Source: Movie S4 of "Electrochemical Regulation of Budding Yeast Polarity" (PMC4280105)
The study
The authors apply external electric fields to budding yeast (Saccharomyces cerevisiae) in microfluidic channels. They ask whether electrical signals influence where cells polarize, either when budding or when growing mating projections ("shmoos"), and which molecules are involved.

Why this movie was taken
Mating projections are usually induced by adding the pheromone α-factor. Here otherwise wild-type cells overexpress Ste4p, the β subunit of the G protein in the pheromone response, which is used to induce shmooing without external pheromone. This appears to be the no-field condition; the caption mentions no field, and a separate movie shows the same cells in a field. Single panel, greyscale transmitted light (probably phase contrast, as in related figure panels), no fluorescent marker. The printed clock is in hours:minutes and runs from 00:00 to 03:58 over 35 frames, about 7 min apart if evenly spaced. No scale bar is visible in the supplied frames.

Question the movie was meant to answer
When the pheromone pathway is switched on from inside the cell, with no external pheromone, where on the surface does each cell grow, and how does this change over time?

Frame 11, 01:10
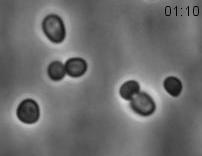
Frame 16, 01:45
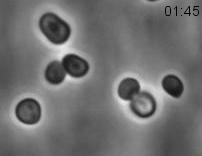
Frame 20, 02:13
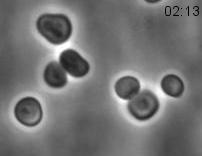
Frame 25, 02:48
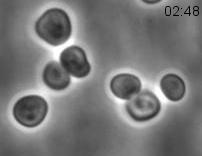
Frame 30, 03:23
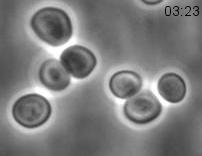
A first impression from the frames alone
Cells polarize with Ste4p overexpressed but never hold one growth site or build a narrow shmoo. Frames: growth is local, with corners, shoulders and blunt points that form and are then absorbed, and each cell ends large and fairly smooth. No bud starts after frame 1 and no neck-bearing projection forms in nearly 4 h, although this induction is described as a way to make cells shmoo. Established: free Gβγ can activate Cdc42 through Far1-Cdc24 and arrest cells in G1. Inference: Gβγ released all over the membrane is enough to form a polarity patch but not to anchor it, so anchoring probably needs spatial information from receptors and Gα.

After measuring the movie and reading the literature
Yeast growth site keeps moving without outside pheromone
In yeast cells with the mating pathway switched on from inside, the place where the cell bulges outward clearly slid around the surface in two of four measured cells and probably in a third, leaving large blunt cells; the source paper's own movie caption already says that growth does not settle at one place.

The first reader's observation holds, but it is already the source paper's stated result. The full Movie S4 caption says the cells 'fail to stabilize polarity at a single place and grow successive shmoos all around the surface'. Figure 1F marks changing growth sites with arrowheads in three cells that match this movie's right-hand trio.

What cannot be tested here comes first. There is no polarity marker, no uniform pheromone without a field, no uninduced cells of this strain, and no receptor, Galpha or Far1 mutant without a field. The reader's mechanism, that receptors and Galpha supply the missing anchor, is therefore untested.

What is seen: the field does not drift. I tracked four cells. In the top cell the fastest-growing part of the edge slid counterclockwise from lower right, over the top, to the left, a range of 236 degrees with 11 of 13 non-overlapping steps in one direction. In the right-hand cell of the middle pair it slid clockwise from 136 to 22 degrees. The far-right cell probably swung and then returned. The bottom-left cell grew too diffusely to separate from noise. Area rose about fourfold in the three cleanly fitted cells, and outlines stayed nearly convex. No new bud was seen.

Three measurements count against an easy reading. First, the direction measure also gave wide ranges in two of four wild-type cells and one of five Ste4p cells in a field; those wild-type values come from windows with almost no growth, but range alone is not proof. Second, interior texture tended to turn with the growth site. Rigid turning is disfavoured because the flanks retract much less than it would require, yet partial rolling remains possible. Third, middle-right is badly fitted early and late.

In a field, four of five tracked Ste4p cells held one growth direction; the fifth used one end and then the other. These cells became blunt capsules, whereas wild-type cells with pheromone and field formed tapered tips by eye. So bluntness is not only a result of roaming, and a cue other than pheromone can hold the direction.

The nearest other paper opened, PMC9027094, describes a mobile polarity site in cells arrested without pheromone by membrane-targeted Ste5. What is left is a small lead: steady one-way sliding in two of four cells, in opposite directions, with no marker and no test against a random walk.

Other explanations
1. Cells turn or roll in the agarose around a body-fixed growth site (about 12% as the main cause). Against: the flanks do not retract as rigid turning requires in 2 of 2 cells tested. For: interior texture turns with the growth site in most windows of both cells, with weak correlations; out-of-plane roll is untested.
2. Separate successive sites, as the caption words it, instead of one sliding zone. Against, in 2 of 4 cells: the growth map is a continuous slanting band. Undecided in the right and bottom-left cells. About 30% that jumps dominate across cells.
3. Overly broad growth zone from strong Ste4p dosage, independent of anchoring: about 40% as a contributor, supported by blunt S5 cells; dosage was not varied.
4. Drift or edge-fitting artefact: less than 3% for the top cell and the middle part of middle-right, but likely to matter for bottom-left, whose range overlaps that of fixed-site controls.
5. Crowding steering growth: about 5%; the top cell's site moved before close contact, but late frames and the touching cells are not free of it.

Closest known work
PMC4280105 (source, opened): the same movie and the same conclusion, in the S4 caption and Fig 1F. Left over: the measured path of the site.
PMC9027094 (opened), the nearest other paper: cells induced with membrane-targeted Ste5 arrest in G1 without pheromone and have a mobile polarity site; the pheromone, Gbeta-gamma, Far1, Cdc24 route is described as important for bias of movement and commitment. Same kind of behaviour; the inducer differs (Ste5 instead of Ste4p) and a marker was used.
Nern and Arkowitz 2000 (G proteins stabilising the axis of polarity) and Dyer 2013 (wandering polarization site): titles seen as citations in PMC9027094, not opened, so leads only. PMC10569529 and PMC8315557: abstracts only, models of mobile polarity sites. PMC4824985: opened by keyword, no matching passage.

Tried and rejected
Threshold segmentation failed after about frame 24 because interiors brighten; replaced by edge fitting. Edge fitting lost the S3 projection, so S3 is by eye only. The first growth-direction measure failed its own positive control: it gave wide ranges in S6 wild-type and some S5 cells. The drift-corrected version recovered fixed sites in 2 of 4 S6 and 4 of 5 S5 cells. Texture rotation was too noisy to decide on rolling, and leaned toward co-rotation. A guessed PMC id was not in the open collection. Searches did not return the classic Ste4/Galpha polarity papers.

